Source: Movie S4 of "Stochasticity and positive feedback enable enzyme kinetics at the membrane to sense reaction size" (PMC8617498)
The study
The authors reconstitute lipid kinases, phosphatases and Ras activators on artificial membranes, without cells, and measure their reactions on membrane areas of different size. Chromium lines on glass divide a flat supported lipid bilayer into corrals; lipids diffuse within a corral but cannot cross the lines, and all regions share the same solution.

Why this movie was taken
PTEN converts PI(3,4,5)P3 to PI(4,5)P2 and has an N-terminal domain that binds its product, PI(4,5)P2. Here the enzyme is 23 µM PTENΔPBD, which lacks that domain. The membrane contains 2% PI(3,4,5)P3, with 5% PS added so the truncated enzyme can work. The grey signal is 20 nM Alexa488-PLCδPH, a sensor from solution that binds PI(4,5)P2, imaged at the membrane by TIRF. Left: grid of 5 × 5 µm corrals; right: unrestricted bilayer. Printed clock 00:00 to 09:00 (apparently min:s), 70 frames. Scale bar 10 µm.

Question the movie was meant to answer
How does the product signal change over time in the corrals and in the unrestricted bilayer when the enzyme lacks its product-binding domain?

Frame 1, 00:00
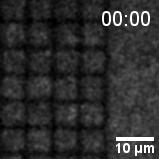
PTENΔPBD is probably only beginning to convert PI(3,4,5)P3 to PI(4,5)P2, although one frame cannot prove it: the PLCδPH sensor gives a faint but definite signal everywhere, in the corrals roughly three times that over the chromium lines. PTEN removes the 3-phosphate from the lipid headgroup. In full-length PTEN, basic residues at the N-terminus let PI(4,5)P2 hold the enzyme longer on a bilayer, a potential positive feedback (PMC7048775). The truncated enzyme keeps its catalytic and C2 domains and must rely on weaker contacts, probably of the C2 domain with the added PS. Wild-type PTEN binds PS alone only weakly, with a Kd near 12 µM (PMC3323581), which fits the high 23 µM dose.

The chromium barriers, dark lines without much sensor signal, isolate the lipids of each 5 × 5 µm corral, while enzyme and sensor exchange through the shared solution. If product made locally steered further catalysis, confinement could change the reaction's pace or make corrals diverge; without product binding, each patch should depend mainly on its own substrate and the common enzyme pool.

At this point the corrals and the open bilayer show similar faint signal, with no corral clearly ahead. The graininess within patches is probably noise at low signal rather than product domains, since lipids mix across 5 µm within seconds. The starting signal may combine early product, weak sensor binding and fluorescence from solution; one frame cannot separate these.

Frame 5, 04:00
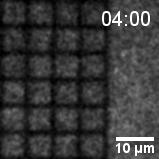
PTENΔPBD has probably made some PI(4,5)P2 by now: the PLCδPH sensor signal has risen since 00:00 by about 40% on the open bilayer and by a little over a quarter in the corrals. Most of the corral gain comes in the first minute, when the membrane comes into sharper focus, so that step may be partly optical. From 01:00, with focus steady, the open bilayer still climbs by about a fifth, which better reflects product forming, while the corrals gain less than a tenth, close to the flicker.

No corral takes off or falls behind its neighbours. The brighter specks inside corrals change from minute to minute, supporting the earlier reading of noise rather than product domains. This evenness is what one expects if every patch draws on the same dissolved enzyme and its product does not recruit more. It does not yet exclude a long lag before acceleration.

The open membrane is now about a quarter brighter than the corrals. That could mean more product there, but loss of light near the chromium could do the same.

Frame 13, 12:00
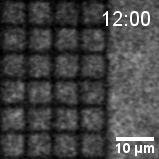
PTENΔPBD keeps converting PI(3,4,5)P3, and clearly so in both membranes: over these eight minutes the PLCδPH signal rises by nearly 30% on the open bilayer and by about 20% in the corrals. The climb is near-steady and no faster than in the first minutes, so nothing yet suggests that PI(4,5)P2 speeds its own production. With product unable to recruit this enzyme, the pace should depend mainly on weak, PS-assisted membrane contact and remaining substrate. A late upturn is still possible.

One corral beside the open membrane brightens at 07:00, then rejoins its neighbours by 09:00. It probably did not run ahead in catalysis: no kinase is listed to reverse the reaction, and PI(4,5)P2 cannot cross the chromium, so real extra product should have persisted. Noise or a passing sensor cluster is likelier.

The open membrane's lead has grown to about a third. Proportional light loss near the chromium would widen that gap too, so faster conversion there is unproven. With the clock past 09:00 at one frame per minute, the 70 frames probably span 69 minutes, making this still early.

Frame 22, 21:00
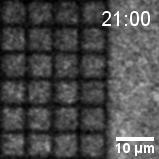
PTENΔPBD is still adding PI(4,5)P2, but more slowly: over these nine minutes the PLCδPH signal rises by about 11% on the open bilayer and about 5% in the corrals, at less than half the pace of the preceding eight minutes. Both membranes slow together. That is how a reaction behaves when it consumes a fixed pool of PI(3,4,5)P3 without product-driven help, although a sensor response that is starting to saturate would look similar. An upturn after a long lag looks less likely, though it is not excluded.

The corrals' continued similarity is informative. A 25 µm² corral with 2% PI(3,4,5)P3 holds roughly several hundred thousand substrate lipids in its outer leaflet, so random single turnovers should average out. Lasting divergence would need something to amplify chance enzyme arrivals, such as product recruitment, which this construct lacks, or a difference already present in that corral's membrane. Corrals that look brighter in one minute do not run away from the rest.

The open membrane gains a larger fraction of its signal than the corrals do. Proportional light loss near the chromium, suggested earlier, would not fully explain that; a larger share of constant background in the corral signal or uneven illumination drift could contribute.

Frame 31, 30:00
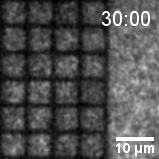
PTENΔPBD keeps producing PI(4,5)P2 with no burst: over these nine minutes the PLCδPH signal rises by about another 10% on the open bilayer and 6% in the corrals, at roughly the pace of the previous interval. After half an hour, neither membrane gives evidence that accumulating PI(4,5)P2 speeds its own production.

One corral bordering the open membrane averages about a tenth dimmer than its neighbours over this interval, with minute-to-minute scatter: it is very dim at 30:00 but nearly matches them at 22:00 and 27:00. The scatter is noise, because the chromium keeps PI(4,5)P2 in or out and no kinase is listed to remove it. The average deficit is probably real, because this corral matched its neighbours in the first minutes and has since gained less. Weaker illumination should have dimmed it from the start, so less substrate, patchier membrane or slower conversion is likelier.

Without a known endpoint, the slow continuing rise could still mean steady turnover or a gradual approach to a plateau. Later frames may separate these.

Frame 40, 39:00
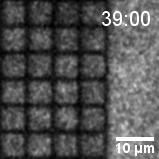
PTENΔPBD is slowing further, with no takeoff: over these nine minutes the PLCδPH signal gains only about 4% on the open bilayer and 2–3% in the corrals, roughly half the pace of the previous interval. The brightest patch on the open membrane, at 38:00, is gone a minute later, so it is not a growing zone of PI(4,5)P2.

One corral in the outermost visible row has been dimmer than both neighbours in that row in every minute since the start. Its deficit was about 12% in the first minutes and is now about 25%, because it gained less while they rose. The corral beside the open membrane noted at 30:00 is also still about 12% dimmer than its neighbours. A fixed difference in illumination would not make such gaps grow, so less substrate or incomplete membrane in these corrals, or slower conversion there, is likelier. Their neighbours show no matching acceleration, so self-amplifying catalysis is not needed.

The decline in pace favours an approaching plateau over very slow constant turnover. The plateau could even lie in the readout: the membrane may hold far more PI(4,5)P2 than 20 nM sensor can report, though this is a guess.

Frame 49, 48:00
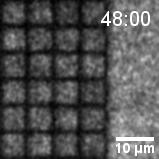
PTENΔPBD produces no detectable further rise in PI(4,5)P2 over these nine minutes: PLCδPH binding stays level in the corrals and on the open bilayer, with changes no larger than the minute-to-minute flicker. The climb that was still measurable before 39:00 is no longer evident, which favours a plateau in the reaction or the readout, although very slow turnover still fits.

Bright patches on the open membrane at 40:00, 44:00 and 46:00 fade within a minute or two and do not spread. Free lipids would probably disperse a micrometre-sized excess of PI(4,5)P2 within seconds, so a growing zone would need enzyme recruitment to sustain it, and none appears.

The dim corral in the outermost row and the one beside the open membrane have levelled off with their neighbours and still lie about 25% and 15% below them. A corral that merely reacted more slowly should now be catching up if the others have run out of substrate. Neither does, so a lower endpoint, from less PI(3,4,5)P3 or less intact membrane, is likelier than slower catalysis.

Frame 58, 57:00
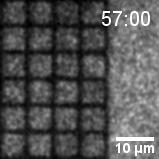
PTENΔPBD again yields no detectable rise in PI(4,5)P2: PLCδPH binding stays level in the corrals and on the open bilayer through 57:00, with only flicker of a few per cent. A second flat interval strengthens the case for a plateau, but does not show whether the substrate is used up, the sensor's response is limited, or turnover is too slow to see. Gradual sensor loss, by bleaching or sticking to surfaces, could also hide a small continuing gain in product.

No corral takes off this late, so a long lag before self-acceleration now looks unlikely on this timescale. A small bright speck in one corral, strongest at 54:00, also shows at 51:00 and 56:00 in the same corner, without brightening the rest of the corral. Free PI(4,5)P2 would spread through the corral within seconds, so this fixed spot is probably clustered sensor or a membrane defect rather than local catalysis. The dim corral in the outermost row keeps roughly the same deficit, without catching up, which still favours less substrate or less intact membrane there.

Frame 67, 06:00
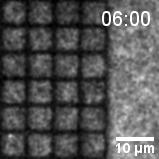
PTENΔPBD gives no detectable further gain in PI(4,5)P2. PLCδPH binding stays level in the corrals and on the open bilayer, with only minute-to-minute flicker. The clock has passed the hour, so 06:00 means 66 minutes: the signal continues unbroken through 00:00, whereas a fresh reaction would start from the dim baseline.

Over the hour, about half of the visible gain came in the first 9 to 12 minutes, and the rest came ever more slowly until roughly 40 minutes. That is the shape expected of a reaction slowing as substrate falls, without product recruiting more enzyme, and it shows no delayed acceleration. The sensor signal alone still cannot show whether PI(3,4,5)P3 is exhausted; a PI(3,4,5)P3 sensor would help.

Most corrals stay in step. The dim one in the outermost row keeps its deficit, still without catching up. The bright speck at 06:00 lies at the same fixed spot as the one at 54:00 and also shows at 01:00, 02:00 and 05:00, so it is probably clustered sensor or a membrane defect rather than noise or a freely spreading excess of product.

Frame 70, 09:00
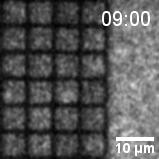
PTENΔPBD produces no detectable further PI(4,5)P2 in the last three minutes (69 minutes in all): PLCδPH binding stays level in the corrals, and a brighter last frame on the open bilayer is within earlier flicker. The bright speck of 06:00 stays in the same corner of its corral at 07:00 and 08:00 and is faint at 09:00, while the rest of the corral does not brighten with it, as expected of a fixed sensor cluster or membrane defect. The dim corral in the outermost row keeps its deficit.

Over the whole movie, from 01:00, the sensor signal about doubles on the open membrane and rises by half in the corrals, fastest at first and level after about 40 minutes. Neither membrane accelerates, and no corral runs ahead of the rest; two lag in brightness but level off with the others, so they probably have lower endpoints. The corrals reach half of their own rise no later than the open membrane (about 9 against 12 minutes). That fits an enzyme whose product does not recruit more of it, so confinement would have little feedback to act on. The brighter open membrane does not prove faster conversion. Linking this behaviour to the missing domain rests on comparison with full-length PTEN.

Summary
PTENΔPBD converts PI(3,4,5)P3 to PI(4,5)P2, and PLCδPH binding reports the product. The enzyme lacks the N-terminal domain that binds PI(4,5)P2, so product should not recruit more of it. It probably relies on PS contacts, and the shared solution supplies every corral.

At 00:00 the sensor gives a faint signal in both membranes; sharper focus may explain part of the first-minute gain. From 01:00 the signal about doubles on the open membrane and rises by half in the corrals. The rise is fastest at first and slows steadily (04:00, 12:00, 21:00, 30:00), as in a first-order reaction, with no lag or upturn. From about 40 min to the end at 69 min (printed 09:00 after the clock passes the hour), neither membrane shows a clear further rise. The plateau could mean exhausted substrate, a limited sensor response or very slow turnover.

No corral accelerates late or runs ahead. Each holds several hundred thousand substrate lipids by my estimate, so without amplification random turnovers should average out.

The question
The product signal rises from the start in both membranes, decelerates and levels off, with no takeoff. Scaled to its own rise, the corral signal reaches half in about 9 min and the open membrane in about 12 min, so confinement does not slow this enzyme. In the paper's companion movie of 100 nM full-length PTEN (Movie S2), corrals take about 150 s to reach half and the open membrane about 95 s, so confinement does slow that one. In its movie of PTEN acting on PI(3,4)P2, whose product is PI(4)P (Movie S5), both take a little over a minute. The contrast supports product binding as the source of the size effect. The movie answers its question for this construct; attributing the difference to the domain is still indirect, because enzyme dose differs and the membrane may too.

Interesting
1. The open membrane starts near corral brightness, then leads; with the signal over the chromium subtracted, it ends about 1.7 times brighter (12:00, 39:00, final 09:00). It may carry more PI(4,5)P2 per area, or the chromium may reduce collected light. Open membrane also ends brighter in Movies S2 and S5, with other enzyme conditions, which favours an optical part. The lead is clear, its cause uncertain. A fixed fluorescent lipid would measure optical loss, and saturating enzyme would give both endpoints.

2. Corrals reach half of their rise slightly sooner than the open membrane. Substrate may run out sooner there, or constant background and early focus change may distort the curves. The corrals are not slower, of that I am fairly sure; that they are truly faster, I am not. A PI(3,4,5)P3 sensor and focus lock would test this.

3. Two corrals, one in the outermost row and one beside the open membrane, end about 25% and 14% dimmer than their neighbours (39:00, 57:00, final 09:00). The first was only 12% dimmer at the start and the second matched its neighbours; both gained less, then levelled off with the rest. That suggests lower endpoints, from less substrate or damaged membrane, rather than slower catalysis or uneven light alone. The deficit is clear, its cause a guess. A tracer lipid and photobleaching recovery would separate these.

